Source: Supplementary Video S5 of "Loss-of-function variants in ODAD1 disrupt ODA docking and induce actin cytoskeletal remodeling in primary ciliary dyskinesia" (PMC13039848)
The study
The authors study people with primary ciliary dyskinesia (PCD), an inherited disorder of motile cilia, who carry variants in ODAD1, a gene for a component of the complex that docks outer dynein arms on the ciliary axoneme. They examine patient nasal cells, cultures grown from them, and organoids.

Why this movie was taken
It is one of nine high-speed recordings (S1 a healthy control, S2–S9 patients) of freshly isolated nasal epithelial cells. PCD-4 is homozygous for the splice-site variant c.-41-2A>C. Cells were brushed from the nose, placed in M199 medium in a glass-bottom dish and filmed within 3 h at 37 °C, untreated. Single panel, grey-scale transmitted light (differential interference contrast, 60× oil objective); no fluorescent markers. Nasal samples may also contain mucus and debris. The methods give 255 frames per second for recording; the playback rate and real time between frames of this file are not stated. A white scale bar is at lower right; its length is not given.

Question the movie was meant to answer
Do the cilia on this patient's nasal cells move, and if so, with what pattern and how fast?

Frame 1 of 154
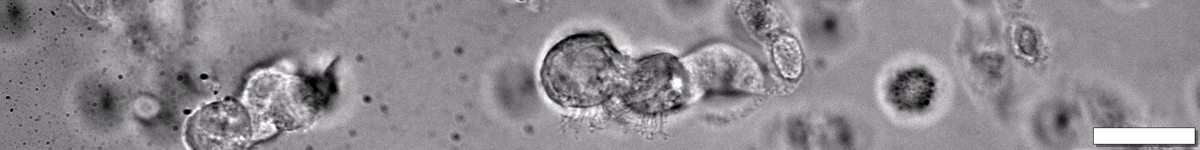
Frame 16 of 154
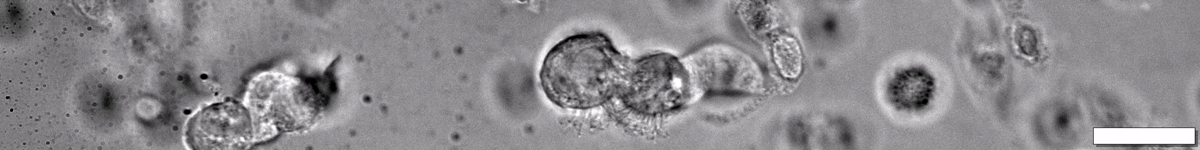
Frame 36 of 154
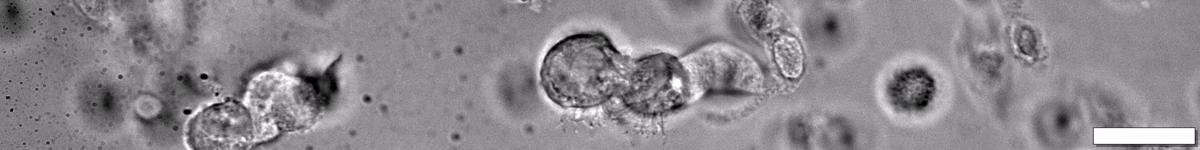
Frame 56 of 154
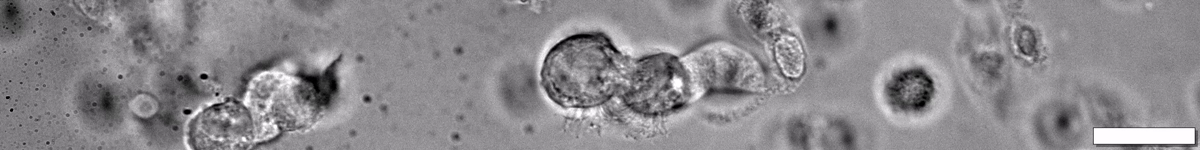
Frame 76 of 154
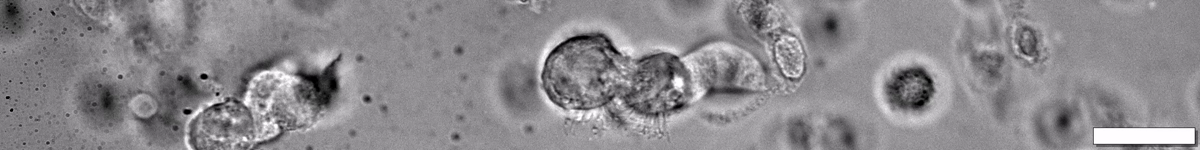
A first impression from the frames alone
Sustained ciliary motion on both fringes despite a homozygous ODAD1 splice-site variant. Seen: both fringes change posture through the whole file while the cell bodies and the separate granular cell keep their internal pattern. Known: ODAD1 loss in other patients removes outer arms and leaves cilia immotile or nearly so. Inference: by its name, c.-41-2A>C hits the acceptor site of an exon that starts upstream of the start codon. A cryptic acceptor in the remaining 5' untranslated stretch could keep the whole reading frame and lower the amount of protein rather than change it; skipping the exon might lose the start codon instead. Motion on both visible fringes fits a dose effect better than a complete null, but inner arms alone could also drive it.

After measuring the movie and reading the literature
Patient's nasal cilia twitch despite lost docking protein
Cilia on 2 of 2 neighbouring nasal cells from one child with a homozygous ODAD1 splice-site variant move irregularly throughout the recording; the paper already reports this, and because it finds almost no ODAD1 transcript or protein the motion is poor evidence for surviving protein, though what drives it was not tested.

What could not be tested comes first: no ATP depletion, no staining or EM on these moving cells, no null filmed at a known matching frame rate. The cause of motion is therefore inferred.

The cilia do move, in 2 of 2 fringes on two joined cells of one patient. After aligning frames to the cell body, motion relative to contrast is 0.43 and 0.30 in the fringes against 0.06-0.07 in the bodies, and it lasts the whole file. The bodies are not quite still: they drift and share a small jitter with other cells, but registration does not remove the fringe motion. Only 2 of 6 fringe pixels look rhythmic, one after correction. On the right cell the outer half moves most; on the left cell it does not.

The same measure finds the control's strong beat and little motion in PCD-1, a frameshift patient, for whom the paper nevertheless plots nearly 4 Hz. PCD-7, same variant, moves weakly; PCD-5 is confounded by rocking. The patient's own ALI culture is almost still.

The first reader proposed that a cryptic acceptor in untranslated sequence might leave a low dose of normal protein. The splice prediction was right: the paper finds a 19-nucleotide deletion at the start of exon 2. The dose idea is not supported: transcript in nasal cells is near zero, ODAD1 staining is lost, and this patient's cultured axonemes lack outer arms and docking complex but keep inner arms. Most airway transcripts encode a longer isoform, in which, I infer, the deletion shifts the frame. Motion alone cannot decide: 2 of 3 frameshift patients also have nonzero beat frequency. Points against me: PCD-3 is at zero, PCD-4 has the highest patient mean, the short-isoform frame survives, and protein blots and EM used immotile cultured cilia.

The best account, about 70%, is residual inner-arm motion, perhaps modified by mucus. A trace of functional protein is not excluded; a compound heterozygote with this allele kept a few outer arms and beat at 0.78 Hz.

The motion is not new: the paper plots PCD-4's beat pattern, kymograph and frequency, and discusses why brushed cells move when cultures do not. One weak loose end is 2 slow patches in the ALI movie, where the figure plots zero; 2 of 4 tested patches failed and cilia are not resolved. Matched frame rates, ATP depletion and EM on brushed moving cells would settle the cause.

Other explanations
(1) Dose effect from a little functional ODAD1 (first reader), about 15%. For: the reader's cryptic acceptor is real; short-isoform frame intact; PCD-4 has the highest plotted patient CBF, and moves more here than PCD-1 (0.30-0.43 vs 0.09); a compound heterozygote with this allele kept some outer arms and slow beating (PMC10651219), though the other allele may explain it. Against: near-zero transcript, lost staining in nasal cells, no full-length protein on western, no outer arms in the cryo-EM map. Missing test: sensitive ODAD1 and DNAH5 detection on moving brushed cilia. (2) Passive motion from flow, vibration or neighbours, or mucus loading, about 9%. For: shared jitter line, weak rhythm, the paper's own Methods caution. Against: survives registration; specks still (perhaps stuck); cilia bend separately by eye. (3) Thermal flicker of limp cilia, about 5%. For: 4 of 6 fringe pixels indistinguishable from red noise. Against: large sharp distal hooks; stiller PCD-1 fringe, but with unknown frame thinning. Missing test for 2 and 3: ATP depletion. (4) Display or codec artefact, under 1%.

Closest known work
Nearest: PMC13039848 (source, opened), same movie, patient and result; nothing of the motion itself is left as new. PMC10651219 (opened): same variant as c.71-2A>C, compound with c.598-2A>C; CBF 0.78 vs 11.99 Hz, a few sections kept outer arms, partial function proposed; differs in zygosity, and its authors could not verify how c.71-2A>C splices. PMC8835943 (opened): homozygous c.1502+5G>A, truncated ODAD1 on cilia, CBF 6.1 vs 15.6 Hz with near-normal waveform; unlike this case. It cites earlier ODAD1 patients as mostly immotile with a few cilia showing stiff, dyskinetic beating, the same kind of motion as here, and shows the longer isoform predominates. Left as new: only the unplotted outer-half motion on 1 cell and the 2 ALI patches, both unproven.

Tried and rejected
Beat frequency in Hz from this file: time base unknown and in conflict with the plotted 4.5 Hz. Tip-only beating as a general finding: 1 of 2 fringes. Debris as a flow test: specks may be attached. Rhythmic beating everywhere: 4 of 6 pixels fail against red noise. PCD-5 as a repeat: its body rocks as much as one fringe box. ALI slow motion as cilia: 2 of 4 patches fail and no cilia are resolved. PCD-1's lower motion as evidence for allele dose: magnification, noise and perhaps frame thinning differ, and the paper plots nearly 4 Hz for PCD-1, which this file does not show.

